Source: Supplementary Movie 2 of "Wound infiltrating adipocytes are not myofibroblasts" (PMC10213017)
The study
The authors ask how fat cells (adipocytes) and fibroblasts of mouse skin respond to injury, and whether one cell type can turn into the other. They use genetic lineage tracing, live imaging of cultured pieces of skin, sequencing and wounds in living mice.

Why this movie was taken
It is one of a series following adipocyte-lineage cells in skin explants from day 0 to day 5 of culture; this one is day 1. The explant is a 2 mm punch of full-thickness back skin from a newborn AdipoqCre;R26mTmG mouse, and cutting it out and culturing it serves as the injury model. Cells of the adiponectin (adipocyte) lineage carry membrane GFP (green); cells without Cre recombination carry membrane tdTomato (red). Single panel, 3D multiphoton time-lapse. The printed clock runs from 0:00:00 to 15:00:00 (15 h) over 61 frames, so about 15 min per frame. Clock zero is the start of recording, not the time of injury. Scale bar 30 µm.

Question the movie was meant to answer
What do the shape, outline and position of adipocyte-lineage cells do over time in injured skin one day into culture, if they change at all?

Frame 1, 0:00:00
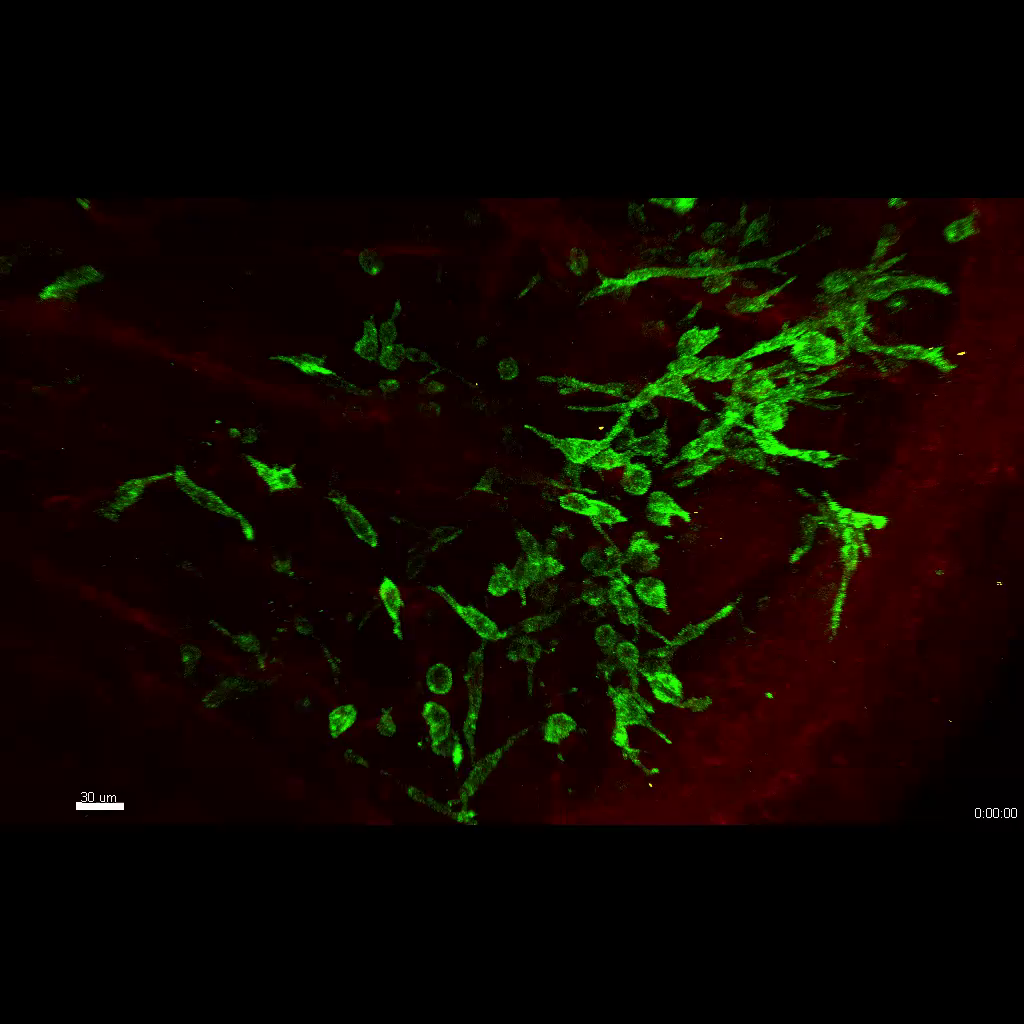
Newborn mouse back skin is just building a layer of dermal fat in the lower dermis, where adipocytes lie among fibroblasts, vessels and growing hair follicles. A mature adipocyte stores triglyceride in one large droplet that keeps it rounded and largely immobile. In normal mouse skin, however, many lower-dermal cells hold only small multiple droplets or none a few hours after birth, and larger single droplets appear over the next day or two (PMC3608551). Here adiponectin-driven Cre has permanently switched the lineage to membrane GFP, so the label reports ancestry and cell outline, not current adipocyte identity or lipid content. Cutting and culturing the explant injures the tissue, and the movie asks whether the lineage then changes shape or moves.

After about a day, the population is already mixed. Some cells remain round or oval, roughly 15–20 µm across, with a membrane rim around a dimmer interior. Many others are spindle-shaped or branched, sending out processes tens of micrometres long; they overlap in a dense network on one side and lie scattered on the other. In the study's day-0 explant the lineage cells are mostly round, oval or short-tapered and form no such network, so the long shapes probably arose in culture by cytoskeletal remodelling. That is a different piece of skin, though, and labelled immature adipocytes could also be elongated. The tdTomato signal is too faint and diffuse to resolve neighbouring fibroblasts.

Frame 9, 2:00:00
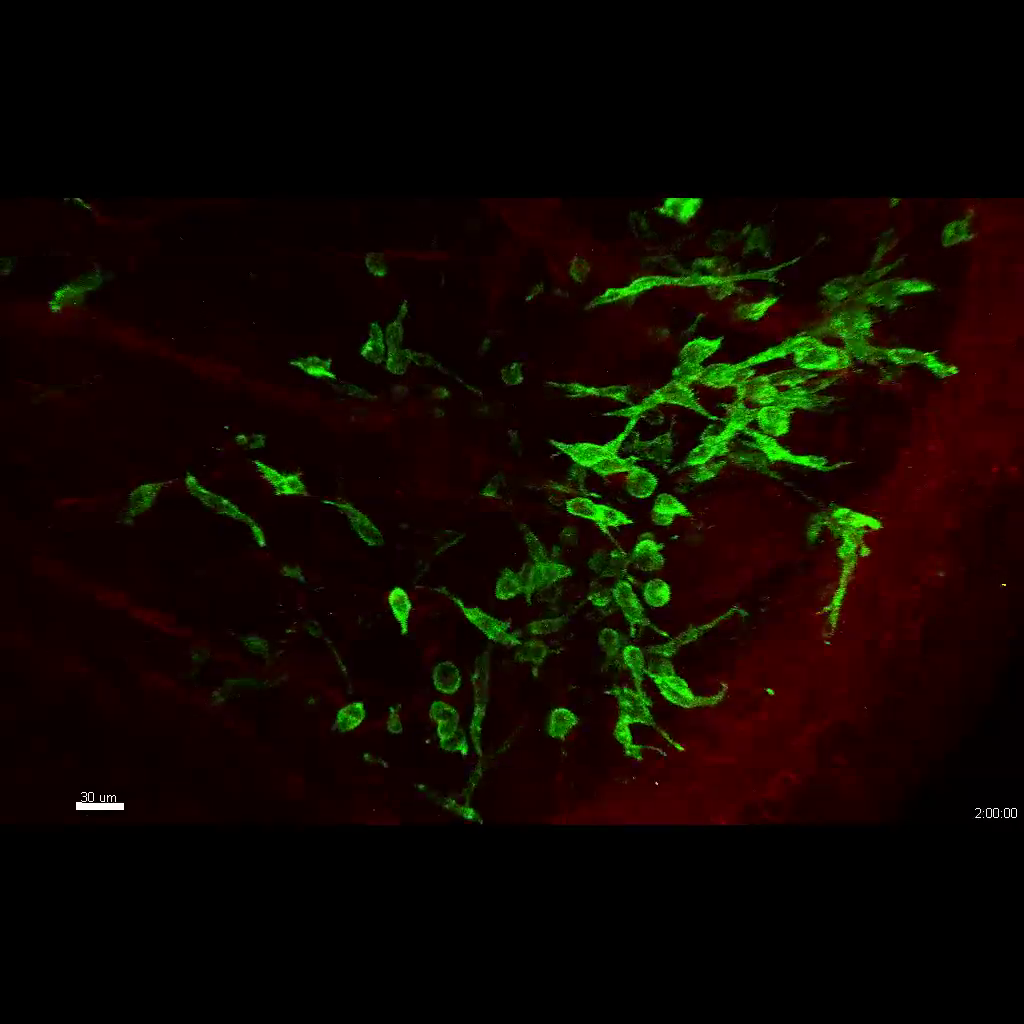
Adipocyte-lineage cells are remodelling their outlines, but over these two hours few clearly travel. The star-shaped figure standing apart from the network, which may be one branched cell or several in contact, progressively shortens the dimmer branch facing the other cells, while its long process persists. In the lower network, one cell draws out a curved, tapering process, and a fine strand becomes visible between the main network and the star-shaped figure. Growth in some places and withdrawal in others probably reflects actin-driven protrusion and actomyosin contraction, with adhesions to matrix gained and lost; none of these is labelled.

Change also runs toward rounder forms. A spindle cell pulls in one end and becomes teardrop-shaped, its length falling from about 38 to 29 µm, and a pointed cell in the central cluster turns nearly circular. Several round cells stay round, so no round-to-elongated conversion is seen yet. Most cell bodies shift only a few micrometres, often together with their neighbours, which suggests tissue drift or slight deformation rather than individual migration.

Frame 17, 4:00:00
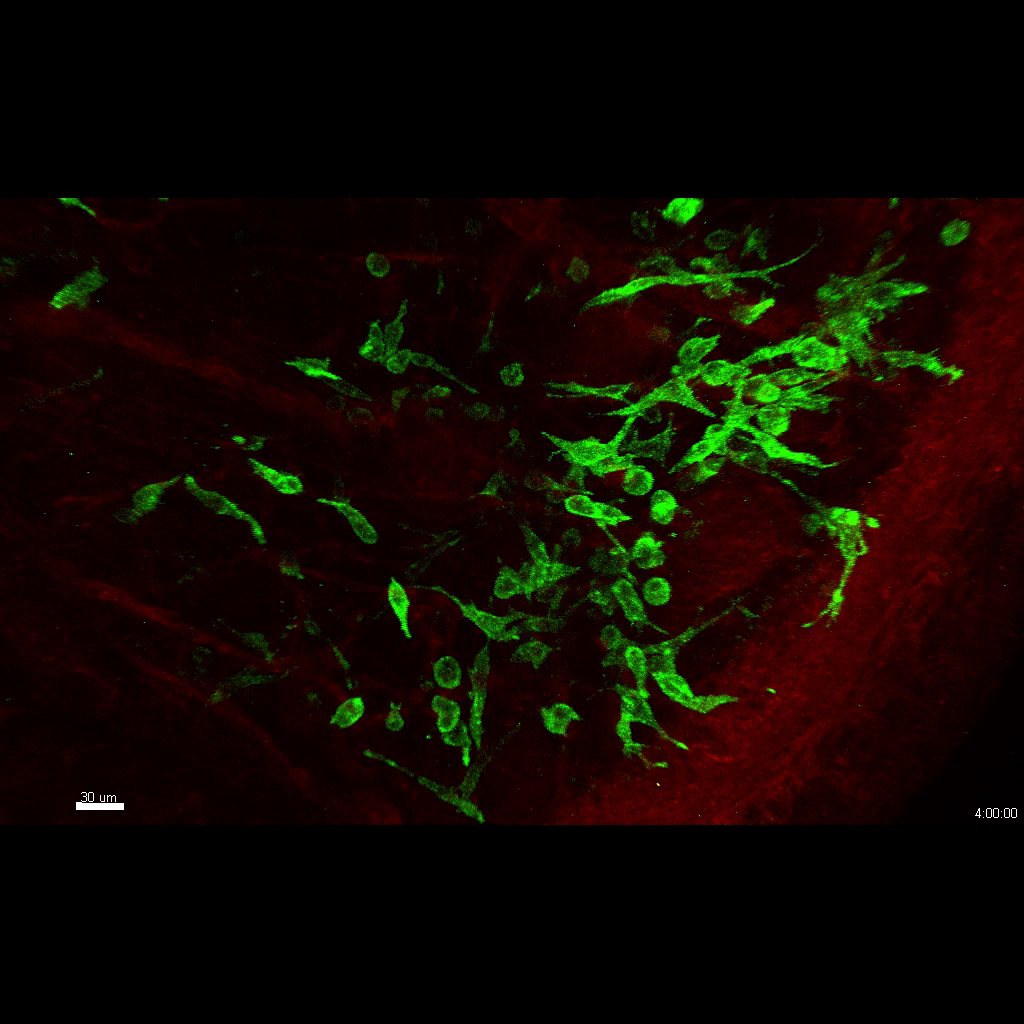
Adipocyte-lineage cells keep reshaping in both directions, and one earlier change now reverses: the spindle cell that had become teardrop-shaped draws out a point at its blunt end and is a spindle again, about 35 µm long. Rounding is therefore not necessarily lasting, at least in a cell that was already elongated. A nearly round cell near the lower network also extends a pointed corner. In the sparse region an angular cell loses its corner spikes but grows slightly longer and more tapered, while the heart-shaped cell near the centre loses its point. At the star-shaped group, the long process changes direction: a side branch near its end lengthens from about 2:15, leaving two tips, and by 4:00 the original tip has withdrawn. The dim network-facing branch has meanwhile gathered into a small rounded body, which suggests a separate cell. The curved process below the network becomes a broader, straighter lobe.

Near the lower edge, a spindle's process looks tens of micrometres longer, though part may simply be better resolved. Probably protrusion and contraction alternate as the cells probe matrix; most bodies stay put, and several round cells remain round. From 3:00 the tdTomato channel resolves branching cords and rounded domes, probably vessels and hair follicles, only because video compression eases, not because expression changes.

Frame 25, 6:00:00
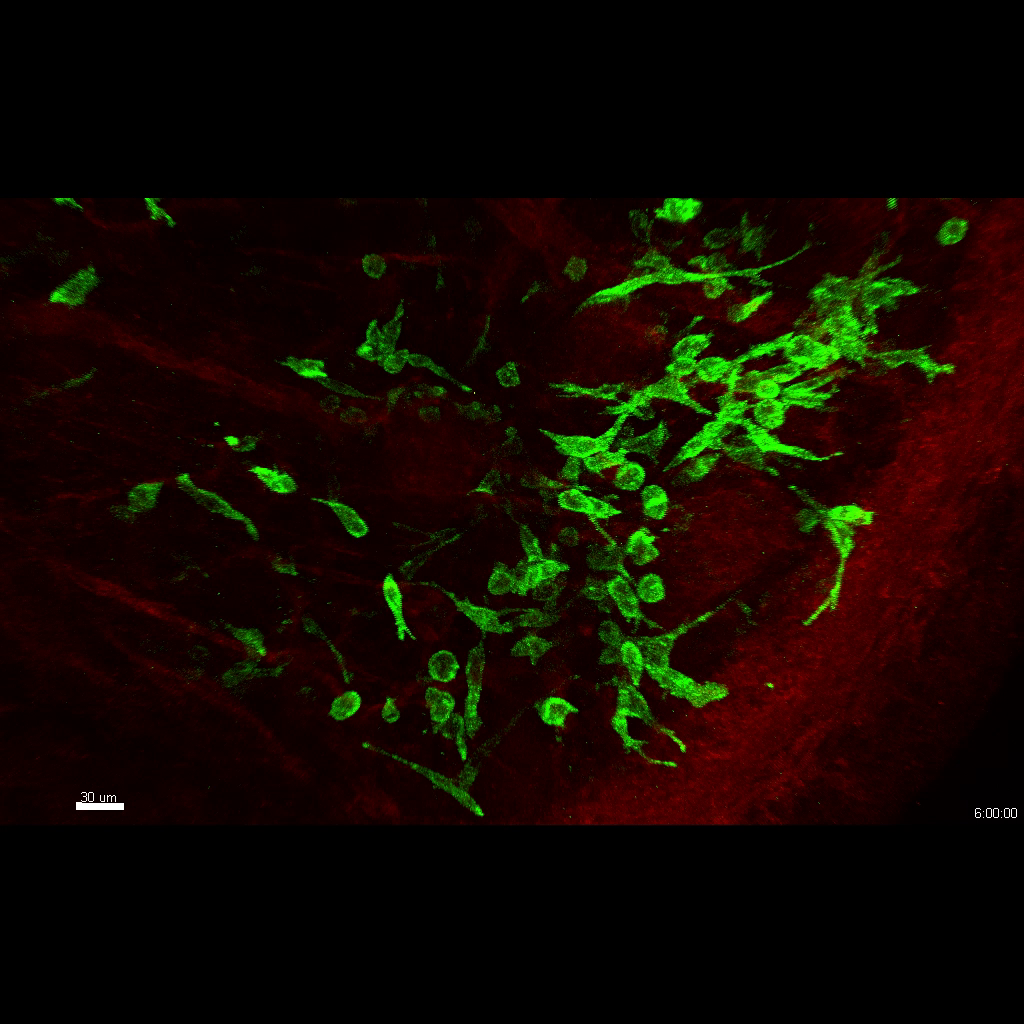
Adipocyte-lineage cells continue to remodel at their margins rather than relocate. The clearest case is the star-shaped group, which over the two hours closes the small loop beside its body and loses most of its short branches. This leaves a compact centre, the small rounded body at its side, and one long process whose new tip still points off at an angle. The strand toward the network also begins to thin. This looks like consolidation toward one dominant axis, probably because branches that lose matrix adhesion retract while the anchored process stays under tension.

Other cells differ. The spindle that had regained its shape now ends in a fork, suggesting competing protrusions at one pole. The broad lobe below the network loses its pointed tip and becomes blunt, so that protrusion was not sustained. In the sparse region, two elongated cells shorten, one from about 36 to 29 µm and one from about 46 to 38 µm, though both stay clearly longer than wide.

Most bodies shift together by a few micrometres, as expected of tissue drift, and several circular cells stay circular. Active remodelling is therefore evident, but sustained migration and lasting round-to-spindle conversion are not.

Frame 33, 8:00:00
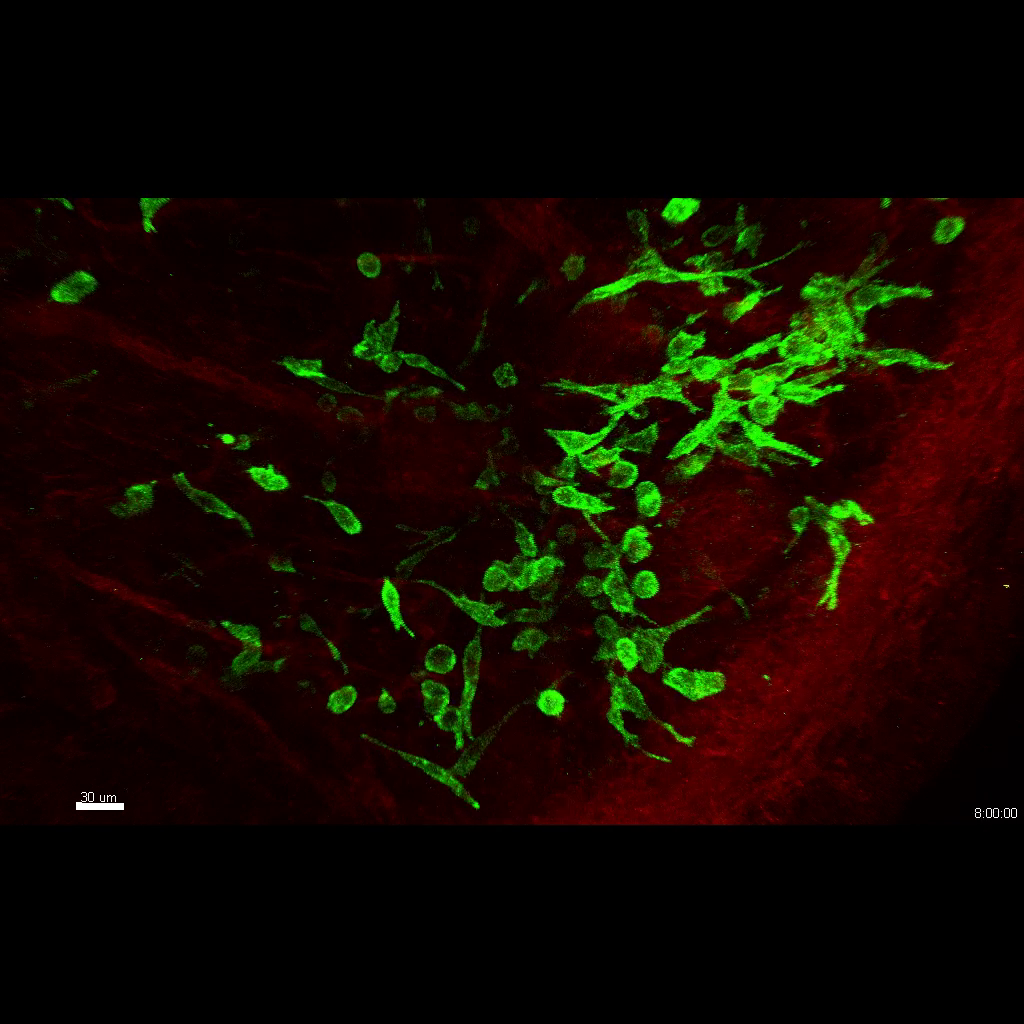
Adipocyte-lineage cells are now releasing attachments, and one shows the rear half of a migration step. The broad lobe below the network proves to be, most likely, a separate cell: its outer edge stays nearly in place while the end joined to the cluster pulls in, mostly late in the interval, leaving a compact, angular cell with a gap behind it. This probably reflects rear de-adhesion and actomyosin contraction. Its centre moves outward, but the front hardly advances, so shortening explains much of the shift.

Beside it, a neighbour's long process withdraws by roughly 20 µm. The strand linking the star-shaped group to the network shrinks to a stub by about 7:00. The cell that had grown a pointed corner becomes circular again, and the forked spindle keeps one prong while the other shrinks to a stub, as if one competing protrusion won.

Consolidation of the star-shaped group was temporary: its long process forks again at the tip from about 7:00, and the small rounded body beside it sends out a fine tail from about 7:30. At the border of the field on the sparse side, a lineage cell lying mostly outside has reached a process about 15–20 µm into view, a possible sign of movement. Round cells nearby remain round; none converts to a lasting spindle.

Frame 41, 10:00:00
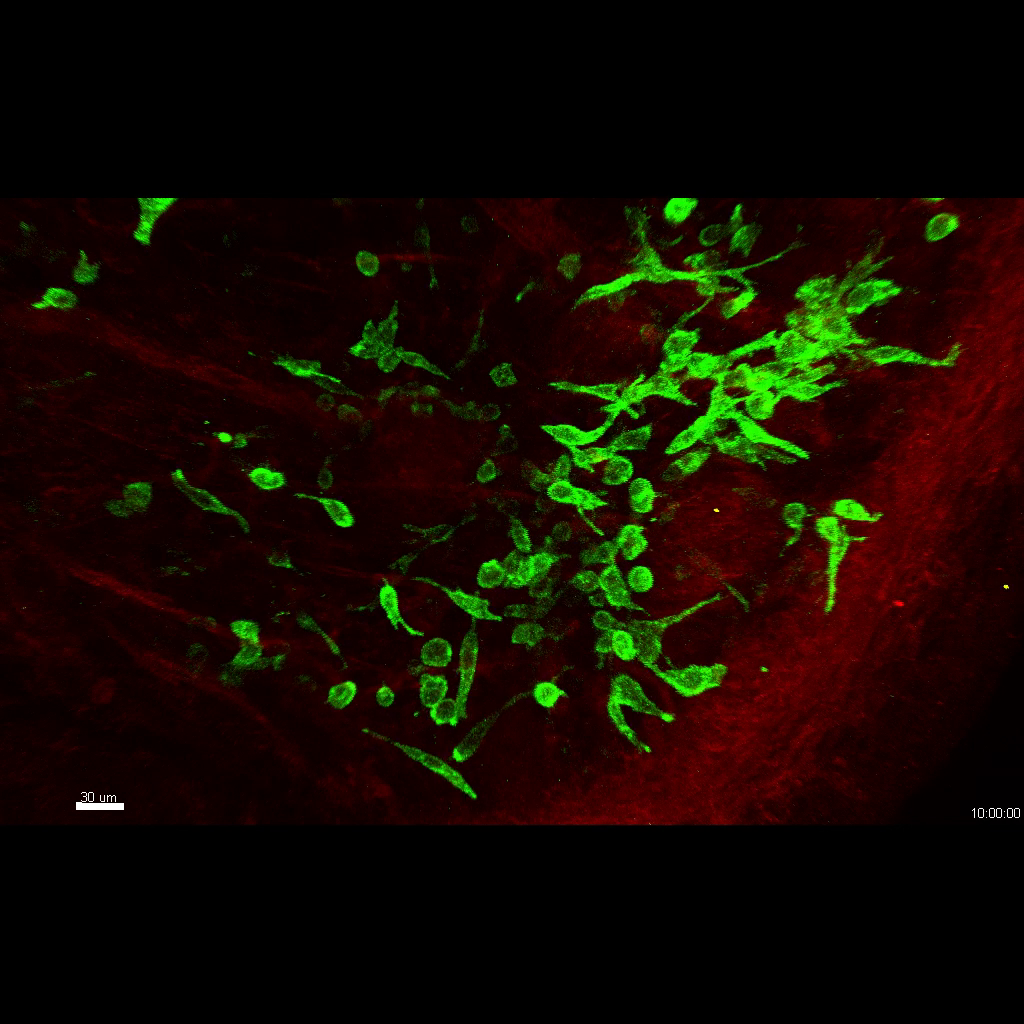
Adipocyte-lineage cells are now breaking contacts with one another, which shows that the star-shaped group was at least two or three touching cells. The rounded body loses its last link to the group at about 9:00 and stands apart with a short tail. The upper part narrows to a bridge and by 10:00 has pulled clear as an oval cell, leaving a body with a single long process and a new side branch. Near the lower edge, a spindle likewise separates from its tapering neighbour. Loss of adhesion plus actomyosin contraction could explain these.

At the far edge of the sparse region, one large oval body, about 30 µm long at 8:15, is two bodies by 8:30. Their centres lie about 18 µm apart at first and 24 µm by 10:00, and both grow pointed ends. This could be a division, but two overlapping cells parting would look similar without a nuclear marker.

Two small cells, one triangular near the centre and one tapered near the lower edge, draw in their points and become nearly round. Elongation goes on too: the process entering at the field border lunges about 12 µm in 15 min, and a spindle in the upper sparse region draws out a fine process by about 13 µm. The compact cell below the network re-extends toward the cluster, so its rear retraction was not a completed migration step, and its neighbour shortens and thickens two processes into an inverted V. Most round cells stay round and in place.

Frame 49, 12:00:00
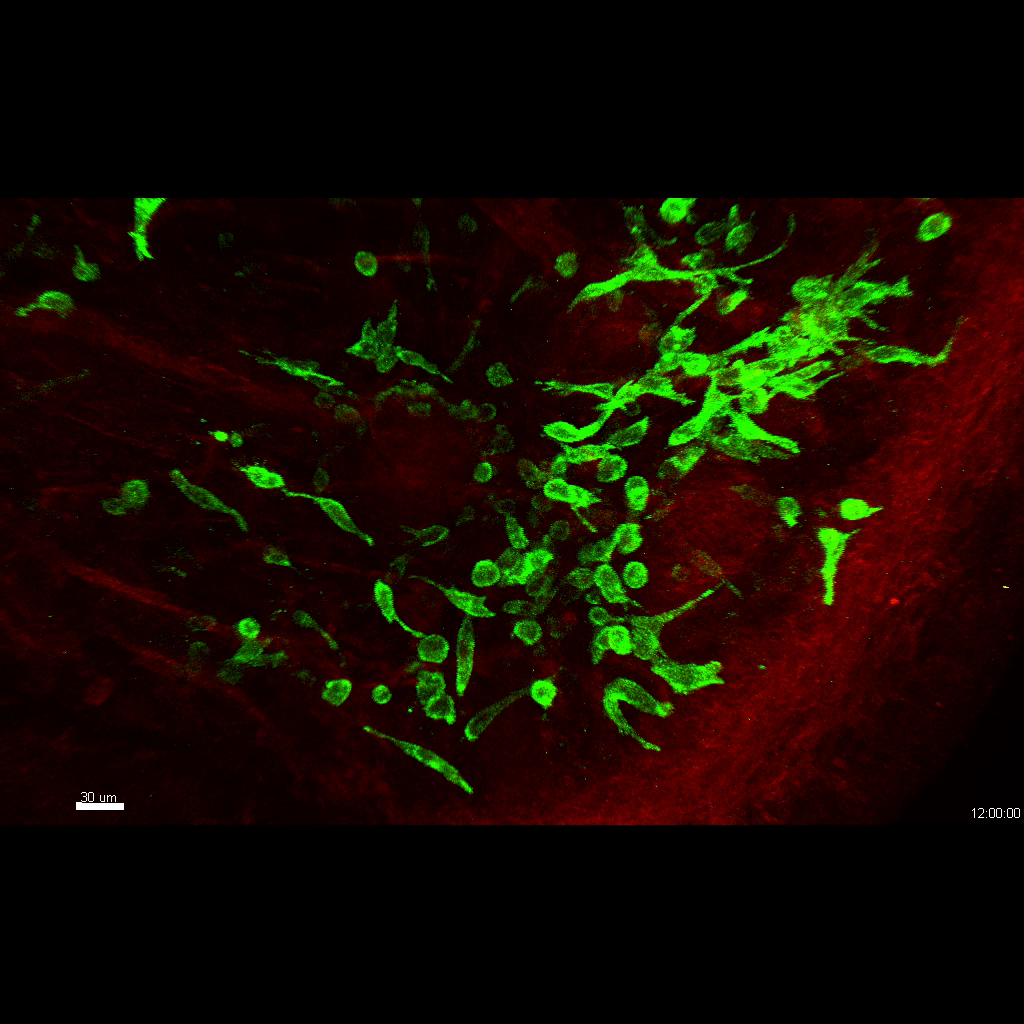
Adipocyte-lineage cells are now elongating in some places while rounding in others, so they are not acting in step. In the sparse region, the teardrop-shaped cell pushes out a new process at its blunt end, mostly after 11:00, and becomes a two-ended spindle. Its oval neighbour sharpens into a lens, lengthening from about 22 to 27 µm, but this cell was itself angular and elongated earlier, so it is not a round adipocyte converting. The once-forked spindle extends its surviving tail by about 10 µm, touches a round lineage cell, draws back, and is in contact again at 12:00. An oval body at the dense network's outer edge becomes pointed and forked. Actin-driven protrusion along matrix, or toward neighbours, probably underlies this.

The opposite change is at least as strong. In the far sparse region a tapered cell pulls in its ends after 9:00 and by 12:00 is a bright sphere about 14 µm across, as in loss of adhesion, entry into mitosis or early cell stress; the movie cannot say which. A dim cell near the centre also becomes round. Among the recently separated margin cells, the one with the long process splits its side branch and keeps one thin prong while the main process shortens and thickens; the short-tailed body pulls in its tail, and the oval cell rounds up, keeping a small point. Near the lower edge, the tapering cell retracts its far tip by roughly 10–15 µm. Most round cells remain in place, so sustained migration is still not evident.

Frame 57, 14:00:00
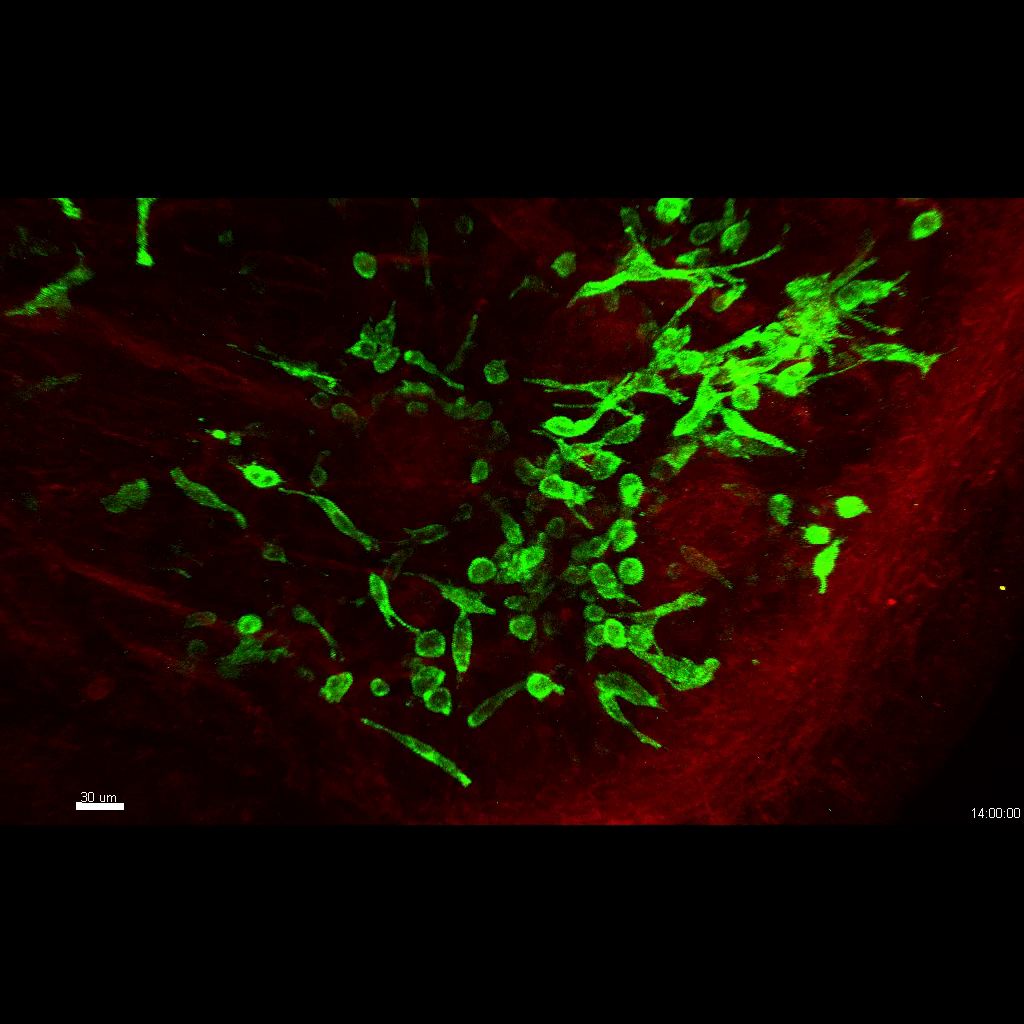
Adipocyte-lineage cells at the tissue margin are again pulling apart and shortening. The separated cell with the long process draws in its tip, notches around 12:45 and by about 13:15 resolves into a small round body and a tapered one. Two touching cells losing adhesion is the likelier reading, since a rounded head with its own outline was already visible on this cell around 10:30 and no single rounded cell precedes the split; division cannot be excluded. In the upper sparse region, an elongated cell likewise leaves its small cluster, its freed end gathering into a knob.

Contacts also form. The two bodies at the far edge that had parted earlier reach toward each other and touch again by about 12:45, together looking like one long spindle. At the dense network's edge, a cell extends a slender process by about 15 µm and meets an elongated neighbour at about 13:45.

The lens-shaped cell in the sparse region grows slightly plumper but keeps most of its length and its pointed ends, and its neighbour keeps its two-ended spindle. Below the network, the long process of one cell becomes shorter and blunt, mostly after 13:15, while the compact cell beside it stretches back to the cluster, probably by renewed protrusion. The sphere in the far sparse region stays round and undivided, and most round cells stay put.

